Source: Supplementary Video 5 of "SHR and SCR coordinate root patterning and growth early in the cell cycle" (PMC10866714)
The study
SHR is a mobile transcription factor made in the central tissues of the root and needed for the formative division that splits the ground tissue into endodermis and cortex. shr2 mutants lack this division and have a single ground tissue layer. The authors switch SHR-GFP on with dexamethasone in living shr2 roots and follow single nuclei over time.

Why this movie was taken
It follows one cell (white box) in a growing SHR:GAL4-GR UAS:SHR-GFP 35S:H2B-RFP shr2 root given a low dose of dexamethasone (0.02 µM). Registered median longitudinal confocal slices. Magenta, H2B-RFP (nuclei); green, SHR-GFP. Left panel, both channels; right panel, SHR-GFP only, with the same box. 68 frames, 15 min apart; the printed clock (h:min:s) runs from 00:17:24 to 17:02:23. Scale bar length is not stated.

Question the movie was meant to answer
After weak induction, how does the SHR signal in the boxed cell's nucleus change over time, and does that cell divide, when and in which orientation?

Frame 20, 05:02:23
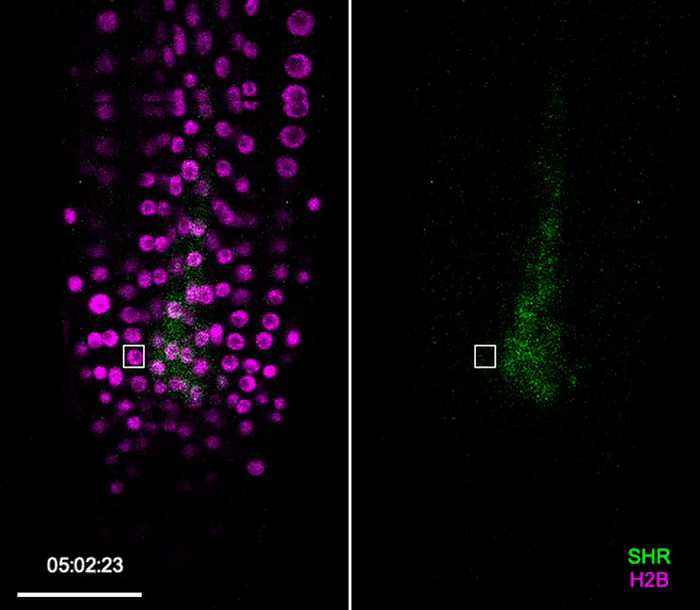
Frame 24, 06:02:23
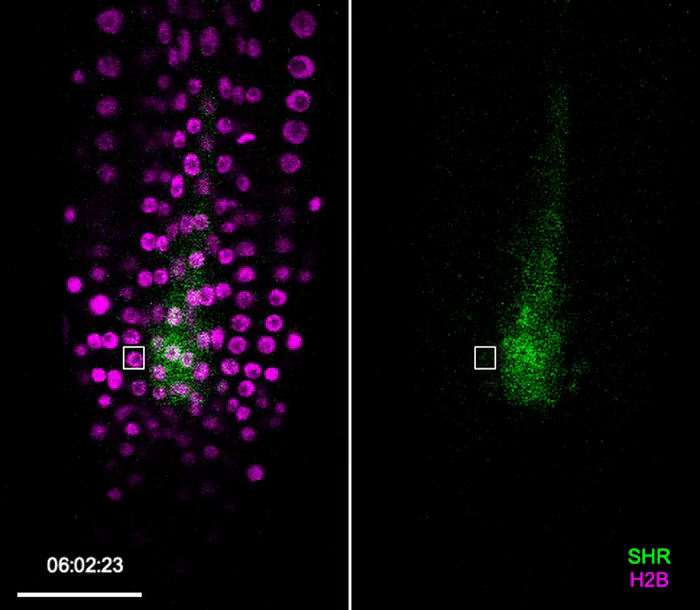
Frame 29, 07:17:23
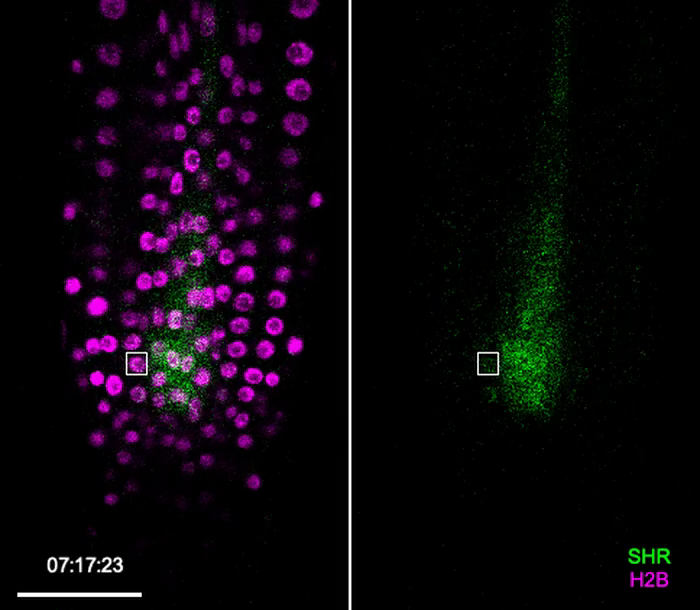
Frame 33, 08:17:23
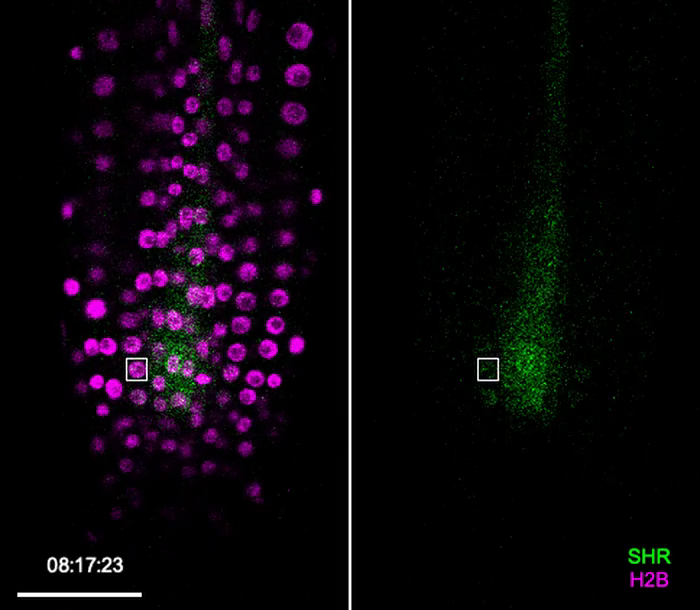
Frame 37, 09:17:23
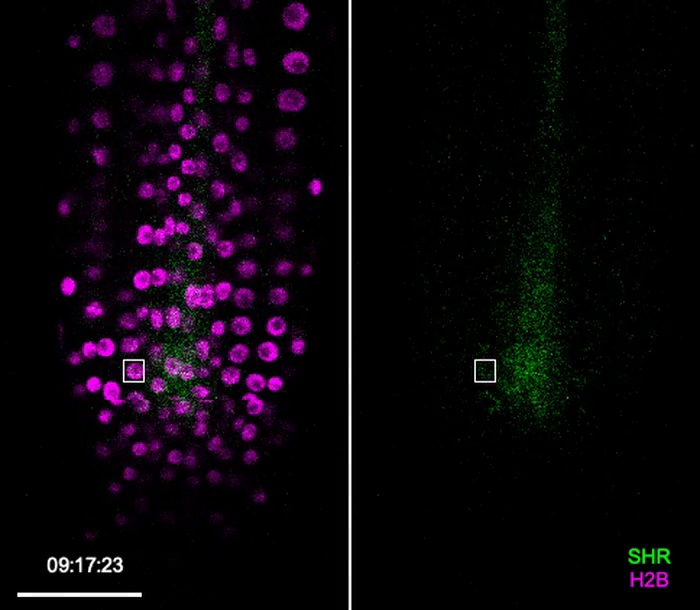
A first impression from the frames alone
A weak SHR pulse has drained to background hours before the cell divides periclinally. The frames show nuclear SHR-GFP appearing around 04:47, peaking around 07:32, falling to near background by 14:17 and reaching background by 16:32. Chromatin then separates across the radius at 16:47, and two nuclei lie side by side at 17:02. shr2 ground tissue normally lacks this orientation. Division comes about nine hours after the SHR peak, with no detectable pool at mitosis. The inference is that a low exposure while the nucleus was still small, probably early in the cycle, committed the plane and was remembered downstream. Sub-threshold SHR acting late is not excluded. This is one cell.

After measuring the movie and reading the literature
A brief SHR pulse precedes a sideways division
In a root lacking SHR, one cell received a brief weak dose of the protein, lost about nine tenths of it, and nine hours after the peak divided in the layer-forming direction, which is the example the source paper itself plots and explains.

SHR moves from the central root tissues into the neighbouring layer, where it turns that layer's division so that two tissues form. The first reader saw that, at a weak dose, one cell received SHR only briefly and divided this way long afterwards.

What cannot be tested here comes first. The movie has no cycle marker, no membrane marker and no removal of residual SHR, and it follows one cell. Cause and memory are therefore inferred.

The observation holds, 1 of 1 boxed cell. Nuclear GFP is 0.18±0.11 above background before induction, rises from frame 19 (04:47), reaches 25.6±3.6 at frames 28-32 and falls below a tenth of its peak by frame 62. Chromatin is in two side-by-side masses at frame 67 and two nuclei lie across the radius at frame 68, 9.0 h after the smoothed peak. The source tissue declines in parallel while the histone signal holds, so defocus does not explain the fall.

Two results go against the first reading. The nucleus is not empty of SHR before mitosis: 2.21±0.31 remains at frames 61-65, about 8% of peak, above every pre-induction frame, and the last drop coincides with a shift of the slice. The cell just below has at least as large a pulse, yet appears to divide transversely; it lies near the quiescent centre, and the Methods exclude cells next to it.

The best explanation is that a low threshold of SHR, met while the nucleus is small, sets the later plane. In this cell SHR rose while nuclear area was in the lowest quarter of its range, with an edge-clipped mask. The paper supplies the population evidence: SHR in the first size quarter predicts the plane with 90% accuracy in confocal data, and first divisions are formative in 94% of hydroxyurea-treated, 52% of unsynchronised and 20% of oryzalin-treated cells. No formative division occurs at 0.01 µM. Late action of residual SHR remains possible for a single cell.

This is not a new finding. The text cites this very movie for a transient low peak triggering division many hours later; Fig. 1f plots the trajectory, Fig. 1g shows the images, representative of 15 cells from 10 roots, and Supplementary Fig. 1b repeats it after correction for fluorophore maturation. Early-cycle setting of the plane is the paper's central claim. The captions of Video 5 and Extended Data Fig. 1b say 'proliferatively', which conflicts with the images and is probably a slip. At high dose, the signal stays near its maximum until mitosis.

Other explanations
1. Residual low SHR acting late sets or helps set the plane (about 12%). For: signal above the pre-induction level in 5 of 5 frames at 61-65; the paper's dark green curve ends near 0.01 from a peak near 0.05 (my reading of Fig. 1f), and stays above zero after maturation correction. Against: oryzalin and size-window data; not tested in this cell. 2. The fall is mainly bleaching, focus or display (about 4%). For: slice shift at 65-66. Against: the decline runs over 30 frames earlier and H2B holds; GFP-specific bleaching is not directly tested, but GFP rises under repeated imaging in Video 3. 3. SHR-independent periclinal division (about 4%). For: I saw no movie of an uninduced root of this line. Against: no formative division at 0.01 µM, 104 cells from 3 roots. 4. Loss only by release at mitosis: rejected, decline starts about 9 h earlier.

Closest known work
PMC10866714 (opened), the source: same cell, measurement and explanation. What is left as new is small: the residual is measurably above its starting value, and a neighbour's transverse division. PMC12640907 (opened, passages): review restating that low threshold SHR and SCR act early in the cycle to set the plane, citing this paper. PMC8514818 (opened, passages): earlier review of the opposed bistable model, where high SHR flips the switch. PMC7768756 (not opened, abstract): SHR-dependent formative divisions need BAM1/2 receptors. Heidstra 2004 (transient SCR suffices) and Cui 2007 (reduced SCR suffices) were seen only as cited in the peer review file.

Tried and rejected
First script failed on an import. Automatic neighbour tracking drifted onto the white box line, so the 'box' and 'above' traces of a check are discarded. First nuclear-size trace was clipped and jumpy; repeated with the box line masked, still touching the window edge. Tested and rejected as main cause: focus, duplicates, saturation, mitotic release. Video 10 judged by eye only. Measurements against the reading: residual SHR of about 8%; slice shift at the final drop; neighbour with a large pulse and a transverse division. Searches for the early SCR clone study and the CYCD6 study did not return those papers.

